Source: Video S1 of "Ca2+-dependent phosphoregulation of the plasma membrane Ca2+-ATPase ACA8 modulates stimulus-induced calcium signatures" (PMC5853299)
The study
The authors ask whether a plasma membrane calcium pump of Arabidopsis, ACA8, and calcium-dependent kinase complexes (CIPK with CBL sensor proteins) that may act on it affect calcium signals in plant cells. They use transient expression in Nicotiana benthamiana leaves and an Arabidopsis mutant.

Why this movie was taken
It illustrates the wounding assay. Leaf cells transiently express a nucleus-targeted FRET calcium sensor, NUP::YC3.6. Images show the cpVenus/CFP ratio in false colour (a higher ratio means more calcium); no colour scale is printed. A leaf piece of about 1 cm x 1 cm lies lower epidermis down on a coverslip, imaged from below by wide-field fluorescence with a 4x objective. The lamina is pressed gently with forceps, which can shift focus. Single panel. The methods give one image every 2 s for leaves; no clock or scale bar is printed, and the wounding frame is not stated. Whether other proteins are co-expressed here is not stated.

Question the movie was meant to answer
Does the nuclear calcium signal change when the leaf is wounded, and if so, where and with what time course?

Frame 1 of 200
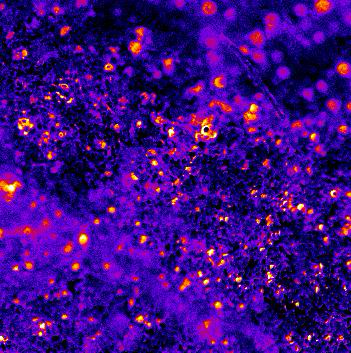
The subject is a living sheet of tobacco leaf epidermis, in which scattered transformed cells carry a calcium sensor in their nuclei. When calcium binds the calmodulin domain of NUP::YC3.6, the sensor folds, CFP passes more energy to cpVenus, and the ratio rises. From other work, plant cells hold resting free calcium near 100 nM, against much higher levels in the wall and vacuole. Channels let it in; pumps such as ACA8 at the plasma membrane, together with other pumps and exchangers, remove it. Nuclear calcium can follow cytosolic calcium through the nuclear pores, though nuclei may also shape their own signals. Pressing with forceps should damage some cells and test how far and how long calcium rises, and how quickly it is cleared.

At this point the nuclei appear as many separate spots between low-ratio surroundings, as expected for a nuclear sensor expressed in a mosaic of cells. Their ratios vary from neighbour to neighbour, with no coherent front or zone of elevated calcium, so the leaf is probably unwounded and near rest. One frame cannot establish a baseline: dim nuclei give noisy ratios, and the enlarged, blurred nuclei on one side lie out of focus, so spot-to-spot differences need not be calcium differences.

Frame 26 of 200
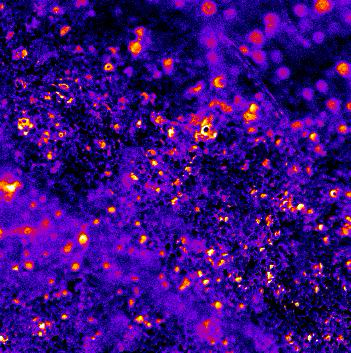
The leaf is still at rest: over about 50 s, if every 2 s image was kept, the nuclei hold their ratios and no rise starts or spreads anywhere in the field. The nuclei also keep their positions and sharpness, so the forceps have probably not yet pressed the lamina. This now gives the baseline that one frame could not. A steady ratio means that calcium entry and removal are in balance in these cells, or at least that any imbalance is too small or brief for the sensor to show.

The same nuclei stay high or low throughout, so their differences are not mainly frame-to-frame noise. They probably reflect fixed features such as expression level, focus depth or background fluorescence, though lasting differences in resting calcium are possible. Each nucleus is therefore best compared with its own earlier value once the wound comes.

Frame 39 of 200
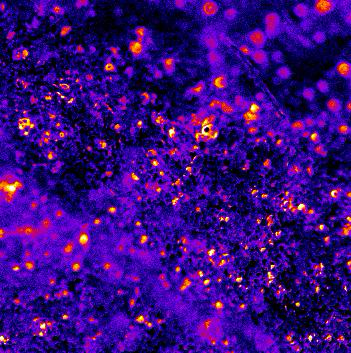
The leaf remains at rest: about 26 s further on, if every 2 s image was kept, the nuclei hold the ratios they had before, and no cell or group of cells starts a calcium rise. The nuclei stay as sharp or as blurred as they were and keep their places relative to one another, so there is still no sign that the forceps have deformed the lamina.

The baseline now covers more than a minute. In that time no nucleus shows a clear spontaneous transient, which suggests that the cells have settled after the leaf piece was cut and mounted, and that the imaging light itself is not driving calcium up. Brief or weak changes could still be missed in dim nuclei. Against this quiet background, a rise that begins at one place and spreads to neighbouring cells could be attributed to the wound with some confidence.

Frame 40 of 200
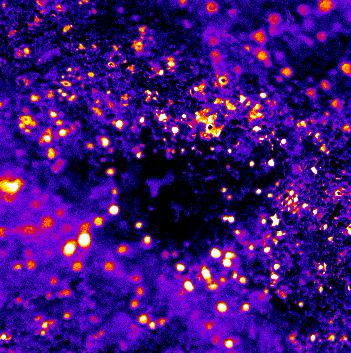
The leaf has now been wounded, and cells around the injury raise their nuclear calcium within a single frame interval, about 2 s if every image was kept. Nuclei bordering the damaged patch jump to high NUP::YC3.6 ratios, forming an uneven ring, while many farther away stay near baseline. Calcium probably enters the cytosol through stretch- or damage-activated channels, or torn membranes, and reaches the nucleus through its pores; a nuclear store could contribute. Because the ring appears almost at once, pressure probably stimulated many cells directly, but spread faster than the sampling cannot be excluded.

Inside the patch most nuclear signals vanish. Crushed cells may have lost their sensor, or the tissue may have been pushed out of focus, so this darkness does not show low calcium. Nuclei also shift and change sharpness, which could alter some ratios, but the strong increases clustered around the wound favour a real calcium response. Whether it spreads outward is still open.

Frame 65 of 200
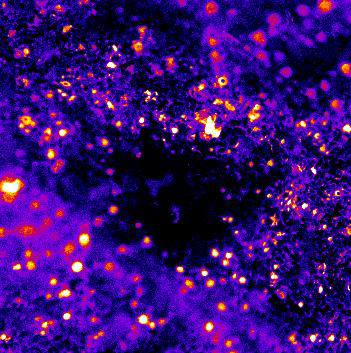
Calcium first climbs for another 4 s or so, if every 2 s image was kept, and then most responding cells clear much of it. Without further movement, nuclei far beyond the wound margin join in: two beyond the upper margin keep brightening for one or two frames and are back near their prewound ratio within about 40 s. On the false-colour scale, half of the rise is typically gone about 20 s after the peak, and by now roughly 60% of the average rise. The nuclei hold their positions, so refocusing is an unlikely cause. The decline probably reflects closing channels plus export by plasma membrane and internal pumps; the movie cannot isolate ACA8.

Against this recovery, about 30 nuclei begin a later rise, roughly 10 to 50 s after wounding. Some had barely responded before; others, including one on the lower wound margin, are rising for a second time. These delayed rises cannot be the initial pressure itself, so a chemical relay is plausible. In wounded Arabidopsis, amino acids such as glutamate diffuse through the cell wall space, and local waves pass without plasmodesmata (PMC9586480). The bright clump on the wound edge, already present before wounding, is still enlarged. The patch remains uninformative.

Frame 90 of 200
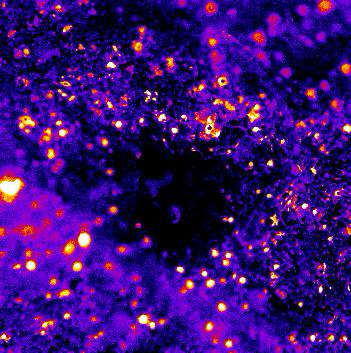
Many cells now raise nuclear calcium a second time, while neighbours still clear it, so the response is asynchronous rather than a front. Over another 50 s or so, about 70 of 257 tracked nuclei rise and about 45 fall. Several of the risers, including nuclei on and just outside the wound margin, had already peaked at wounding and partly recovered. A distant nucleus beyond the upper margin also rises, whereas several below and to one side of the wound, and one on the lower margin, fall. The nuclei hold their places, so focus drift is unlikely to cause these opposing changes. The timing of late rises follows distance from the wound weakly at best, which fits cell-by-cell triggering better than one signal spreading evenly outward. The second rise could come from a wound chemical reaching the cell, from renewed channel opening, or from release by internal stores.

The clump on the wound edge has shrunk most of the way back toward its prewound extent, and the dark centre it had before wounding has reappeared, so it probably includes cells recovering from a real rise. The damaged patch regains no clear sensor signal.

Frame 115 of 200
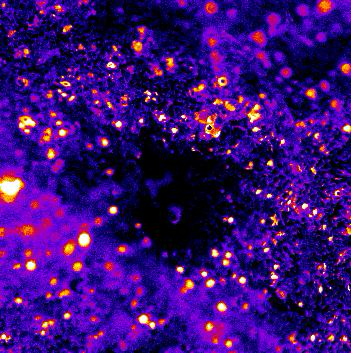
Across the tissue, calcium entry and removal now roughly cancel, about 150 s after wounding if every 2 s image was kept: the average ratio of the responding nuclei is flat, near 40% of its peak rise, while individual cells still move in opposite directions. A nucleus on the side margin of the damaged patch, which jumped at wounding and then recovered almost fully, climbs most of the way back, a clear second rise. A small nucleus much farther out on that side, silent until now, makes its first strong rise, while another on the nearby wound margin keeps falling. Above the wound, the distant nucleus that rose earlier is declining, and one of the late responders below it also eases down. Late transients are therefore reversible, so those cells can still remove calcium.

YC3.6 follows calcium within seconds, so these slow changes probably reflect the cells rather than sensor lag. A second rise in a cell that had nearly recovered means that its removal system had worked and that entry or store release has resumed, rather than that its pumps simply failed. ACA8 would lower nuclear calcium only indirectly, by draining the cytosol that exchanges with the nucleus. The crushed patch still yields no readable signal.

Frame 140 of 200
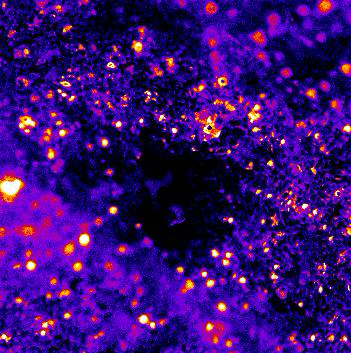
Calcium removal now outpaces entry across the responding tissue, not only at the lower wound margin, about 200 s after wounding if every 2 s image was kept. Of 257 tracked nuclei, about 45 fall appreciably and fewer than 10 rise. One nucleus on the lower margin, which had risen a second time, falls from a high to a moderate ratio, and the side-margin nucleus that climbed before now eases down. Nuclei that never responded stay almost level, so bleaching or drift of the ratio does not explain the fall.

Recruitment is rarer but not finished: a few distant cells still begin a rise. One far above the wound climbs from a steady ratio to a high one, and another farther to the side makes a small second rise. A decline this slow, compared with the near-instant rise, probably means that some entry persists while pumps and exchangers work against it. Pumping by ACA8 could contribute, but without a comparison its share is unknown.

Inside the crushed patch, a faint, low-ratio crescent gains a thin lower edge early on and then changes little. It does not look like a nucleus; leaking sap or settling debris is more likely than recovering cells.

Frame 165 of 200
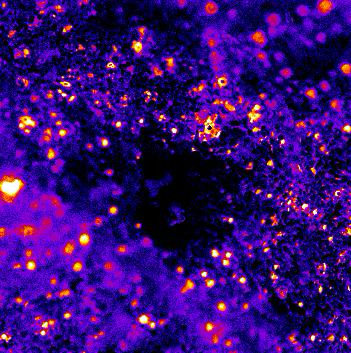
Cells go on clearing calcium, and no steady state has been reached about 250 s after wounding, if every 2 s image was kept. The decline is now at its steepest since the early recovery: about 50 of 257 tracked nuclei fall appreciably, only a few rise slightly, and no cell starts a strong new rise. The nuclei to one side of the wound that had risen twice are among those falling, and they do so without moving. On the false-colour scale the responding nuclei still hold about a quarter of their average peak rise. Nuclei that never responded stay level, so the fall is a change in the responding cells rather than a general drift of the ratio.

A fall over minutes suggests that lingering entry fades while pumps and exchangers keep draining the cytosol. Some nuclei are back near their own resting ratio and others remain above it. The distant nucleus above the wound that rose late stays high, so timing still differs between cells. The clump on the wound edge has stopped shrinking near its prewound extent, which fits a return to its own baseline. The crushed patch regains no nuclear signal, so lasting loss of sensor or focus there remains likely.

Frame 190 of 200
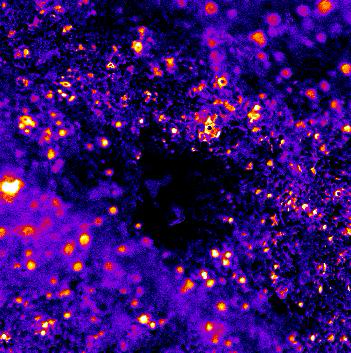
Calcium removal still exceeds entry about 300 s after wounding, if every 2 s image was kept. Over the last 50 s the responding nuclei have lost ratio nearly as fast as in the 50 s before, with about 45 of 257 tracked nuclei falling appreciably and almost none rising; nuclei that never responded hold level. No cell starts a strong new rise, so any remaining wound signal is too weak to recruit more cells in this field. On average the responding nuclei now keep under a fifth of their peak rise.

The response as a whole was a near-instant rise strongest around the injury, recovery of most of it within about a minute, scattered late and second rises over the next one to three minutes, then slow clearance that is still under way. Its unevenness probably reflects differences between cells in continuing entry and in pumping, but the movie cannot assign either to ACA8. The crushed patch regains no nuclear signal, and its faint low-ratio shapes fade slightly, so cells there show no sign of recovery.

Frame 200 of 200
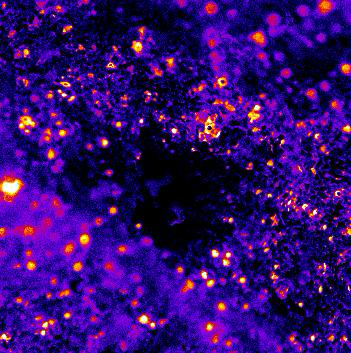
The tissue ends the movie still slowly clearing calcium, about 320 s after wounding if every 2 s image was kept. Over these last 20 s the change in any one nucleus is small, but taken together the responding nuclei keep falling at about the same rate as before, while those that never responded stay level. No cell starts a clear rise, and positions hold. The recording therefore stops before balance is reached, not on a plateau.

About half of the responding nuclei are near their own prewound ratio, and roughly a fifth remain clearly above it; the shift of the tissue at wounding makes the individual comparisons approximate. The crushed patch still gives no readable nuclear signal, so lost sensor or lost focus remains likely there. In the surviving tissue, wounding raised nuclear calcium abruptly, then later and unevenly in scattered cells, some for a second time. Slow clearance probably reflects pumping against fading entry. Testing ACA8's share would need matched leaves with altered pump or CIPK–CBL activity, comparing the peak and decay of each nucleus against its own baseline.

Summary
This leaf epidermis keeps free calcium low by balancing entry through channels against removal by pumps and exchangers. NUP::YC3.6 reports that balance in the nuclei of transformed cells. If every 2 s image was kept, the nuclei stayed near rest for about 76 s (frames 1–39), with stable differences between cells. At about 78 s (frame 40) the leaf was wounded, and many nuclei around the crushed patch rose within one interval, probably through direct mechanical opening of calcium entry. The rise peaked about 4 s later (frames 41–43) and included scattered distant nuclei. Half of it was typically gone about 20 s after the peak. From roughly 10 s to 3 min after wounding (mostly frames 46–120), further nuclei rose late, and about 50 of 257 tracked nuclei that had already responded rose a second time. From about 150 s (frame 115) clearance dominated, and it was still under way at the end (frame 200). By then about half of the responding nuclei were near their own starting ratio and others stayed higher. The crushed patch never regained readable nuclei.

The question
The nuclear calcium signal does change on wounding, and the movie shows this clearly: frame 39 is quiet, while frame 40 has strong rises concentrated around the damaged patch. Where: about 70% of tracked nuclei near the patch jump at once, against about 30% of those farthest away. When: a peak within seconds, main recovery within about a minute, late and second rises over the next minutes, then slow decline without a plateau (frames 115–200). Nuclei that never responded stay level during that decline, so bleaching is not the explanation. The signal inside the wound is unreadable, the shift and refocusing at wounding blur some amplitudes, the brightest nuclei saturate the display, and without a colour scale or scale bar, calcium levels and spread speed cannot be given. ACA8 and CIPK–CBL roles are untested here.

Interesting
First, nuclei well beyond the wound margin rise in frame 40, rise further without moving in frames 41–42, and are back near baseline by about frame 55, while close neighbours barely respond. Pressure may reach distant cells directly, or a very fast signal may select competent ones. I am fairly confident that the rise is real, because it continues after the tissue has stopped moving. Faster imaging with a calcium-insensitive FRET control would test this.

Second, late rises are scattered rather than forming a front, their timing follows distance weakly at best, and many are second rises. One nucleus on the side margin peaks at wounding, is near its prewound ratio by frame 75, peaks again near frame 115 and recovers by frame 200. Its removal system therefore works twice, and entry or store release must resume in between. I am confident of the pattern, not the cause. In Arabidopsis, local wound waves depend on GLR3.3 and not on plasmodesmata (PMC9586480); glutamate-receptor blockers and stable sensor lines could test the relay here.

Third, one nucleus on the lower wound margin rises at wounding, falls below its prewound ratio by about frame 90 and stays low and blurred from frame 140. The cell may be dying and losing sensor, or over-exporting calcium; focus loss is also possible, so confidence is low. Separate CFP and cpVenus traces plus a viability dye would distinguish these.

